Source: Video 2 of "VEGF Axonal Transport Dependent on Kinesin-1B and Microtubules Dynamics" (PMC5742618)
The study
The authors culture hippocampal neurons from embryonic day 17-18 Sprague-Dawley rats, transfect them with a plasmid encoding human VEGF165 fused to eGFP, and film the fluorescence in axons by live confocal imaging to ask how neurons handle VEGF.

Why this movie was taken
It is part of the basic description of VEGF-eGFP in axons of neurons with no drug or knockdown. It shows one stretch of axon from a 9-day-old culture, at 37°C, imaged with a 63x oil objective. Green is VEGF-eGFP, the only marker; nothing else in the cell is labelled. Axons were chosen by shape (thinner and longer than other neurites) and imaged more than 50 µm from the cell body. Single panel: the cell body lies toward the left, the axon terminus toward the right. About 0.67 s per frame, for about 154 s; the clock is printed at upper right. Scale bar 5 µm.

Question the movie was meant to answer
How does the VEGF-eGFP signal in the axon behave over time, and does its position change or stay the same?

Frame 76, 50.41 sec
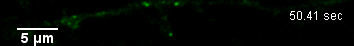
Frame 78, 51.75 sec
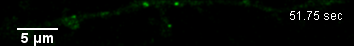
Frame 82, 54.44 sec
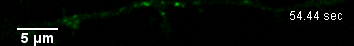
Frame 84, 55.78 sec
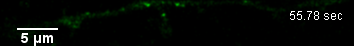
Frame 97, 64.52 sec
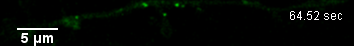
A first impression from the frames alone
Two VEGF-eGFP carriers about a minute apart make the same one-way circuit of the branch end. Seen: both carriers go down the soma-ward rim (frames 73 and 167), round the tip and come up the terminal-ward rim (frames 76-79 and 171). At matching points they lie within roughly 0.2 µm of each other on the contact sheets. From the notes, each takes about 8 s from branch entry back to near the junction, and neither pauses at the tip. Known: axonal dense-core vesicles can reverse at a distal bouton and circulate, usually explained as a kinesin-to-dynein switch. Inference: the shared rim path, shared sense and lack of a tip pause fit one looped microtubule that kinesin could follow all the way round, or a path forced round a central organelle. The branch would then be a fast inspection circuit, not a delivery endpoint.

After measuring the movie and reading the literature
Two VEGF carriers round a branch tip alike
In one cultured rat neuron, two of two bright VEGF-carrying vesicles that entered a short side branch travelled down one side of its ring-shaped end, round the tip and up the other side without a detectable stop at the tip, then left the branch.

What is missing comes first: no microtubule or motor marker, no inhibitor, one branch end and two visits. The mechanism cannot be tested here.

VEGF is secreted, so the bright spots are probably transport vesicles. A short side branch ends in a swelling that looks like a ring in the average image. Two bright vesicles enter it in 154 s, and 2 of 2 make the same trip: down the soma-ward limb, across the tip, up the terminal-ward limb. Mean speeds are 0.95 and 1.00 µm/s over 8.1 and 8.7 s. The limbs lie 1.3 µm apart, so this is a real round trip, far above noise. The two paths agree to about 0.2-0.3 µm once drift and the second carrier's dim inward leg are allowed for.

Neither carrier detectably stops at the tip. The fitted extra time there is 0.06 +/- 0.19 s and -0.60 +/- 0.31 s. Both do slow elsewhere: the first dips just before and after the tip and then sits 11 s in the neck; the second slows in the neck going in.

The second carrier arrives from the terminal side moving retrogradely, halts at the junction, makes the circuit, slows again and leaves anterogradely. The first emerges from a cluster beside the junction and returns into it; its origin and later direction are unclear. So no rule about where carriers go afterwards can be drawn.

The safe reading is that vesicles turned at a branch end without capture. That is a miniature of known circulation, in which secretory vesicles reverse at distal ends. The stronger reading, one curved microtubule followed throughout by kinesin, fits the separate limbs and missing tip stop. But a switch to dynein faster than about 0.4 s, or a hop between two bundles, would look the same and rests on an established mechanism. The shared sense proves little, since two carriers choosing at random agree half the time. A folded neurite or central organelle could also force a rim path. I give the single-motor loop about one in four.

None of the 3 other movies contains a visited ring-ended branch. All six figures of the paper were viewed; Figure 2's kymograph covers the shaft for 80.67 s and omits the branch. The passages read do not mention the event.

Verdict: a clean observation, not reported in the parts of the paper examined, of a known kind of behaviour. To decide the mechanism, film many such ends at about 10 frames per second with a microtubule marker, scoring sense and tip time, with acute dynein inhibition: a switch predicts vesicles trapped at the tip, a kinesin loop predicts completed circuits.

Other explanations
1. Motor switch or microtubule change at the tip (about 55-60%). For: established turn-round mechanism at distal boutons, needing dynein or dynactin in flies. Against: no detectable stop and opposite limbs used, but a fast switch between two splayed bundles gives the same picture.
2. The thin neurite itself is folded into a loop (about 15%, overlaps the looped track). For: hollow ring in the mean image. Against: centre keeps over half the rim signal, though blur could do that.
3. Chance same sense: 2 of 2 agreeing has probability 0.5. 'One-way' is therefore not established.
4. Same vesicle twice (under 5-10%). Carrier 1 leaves at f98-101 and carrier 2 arrives from the terminal side at f154-159. A detour is not strictly excluded: a spot that may be carrier 1 moves anterogradely past x=169 by f129.
5. Artefact. Excluded: continuous tracks, intensity well above background, no repeated frames.

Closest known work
Nearest opened: PMC12772503 (passages): secretory vesicles circulate through the axon arbour and reverse at distal termini, citing Wong 2012 and Bharat 2017 (hippocampal neurons); dynein loss accumulates them distally. Same: arrival, turn at an end, departure without capture. Left as new: a resolved path down one limb and up the other of one hippocampal branch end, twice in the same sense, with VEGF as cargo.
PMC13202839 (opened): retrograde exit from the most distal bouton removes excess vesicles and needs dynactin; supports rival 1. No path round the bouton.
PMC11234195 (opened): vesicles turn, pause or go straight at a C. elegans branch point; no turn inside a branch end.
PMC9718525 (opened): NPY vesicles in mouse axons change direction and pause at synapses; no branch-end circuit.
PMC6884004 (opened): no match for looped or hairpin microtubules. PMC1180452 (BDNF-GFP in axons): title and abstract opening only.
Wong 2012 and Bharat 2017 themselves: not opened (ids tried in checks were unavailable), so either may show such a path. Looped microtubules in growth cones and boutons: general knowledge, not read.

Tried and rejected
Withdrawn from my first version: 'each left in the direction it had come from'. It holds for carrier 2 (1 of 2); carrier 1 merges into a cluster 2-3 frames after leaving and may later have gone anterogradely. The neck also points soma-ward, so any exit starts that way, as carrier 2's did. 'Stops only where a motor change is needed' is withdrawn for the same reason.
Fainter rim traffic: lagged correlation along the path with visits excluded gave no consistent direction. Other bright rim visits: none. Left varicosity: carriers cross both ways by similar routes, no circling. Second side branch near x=200: no bright visit.
First reader's '8 s each' is right for the circuit, but carrier 1's whole stay was about 20 s including the neck stop. Its 'one-way' and 'inspection circuit, not delivery endpoint' go beyond two visits.

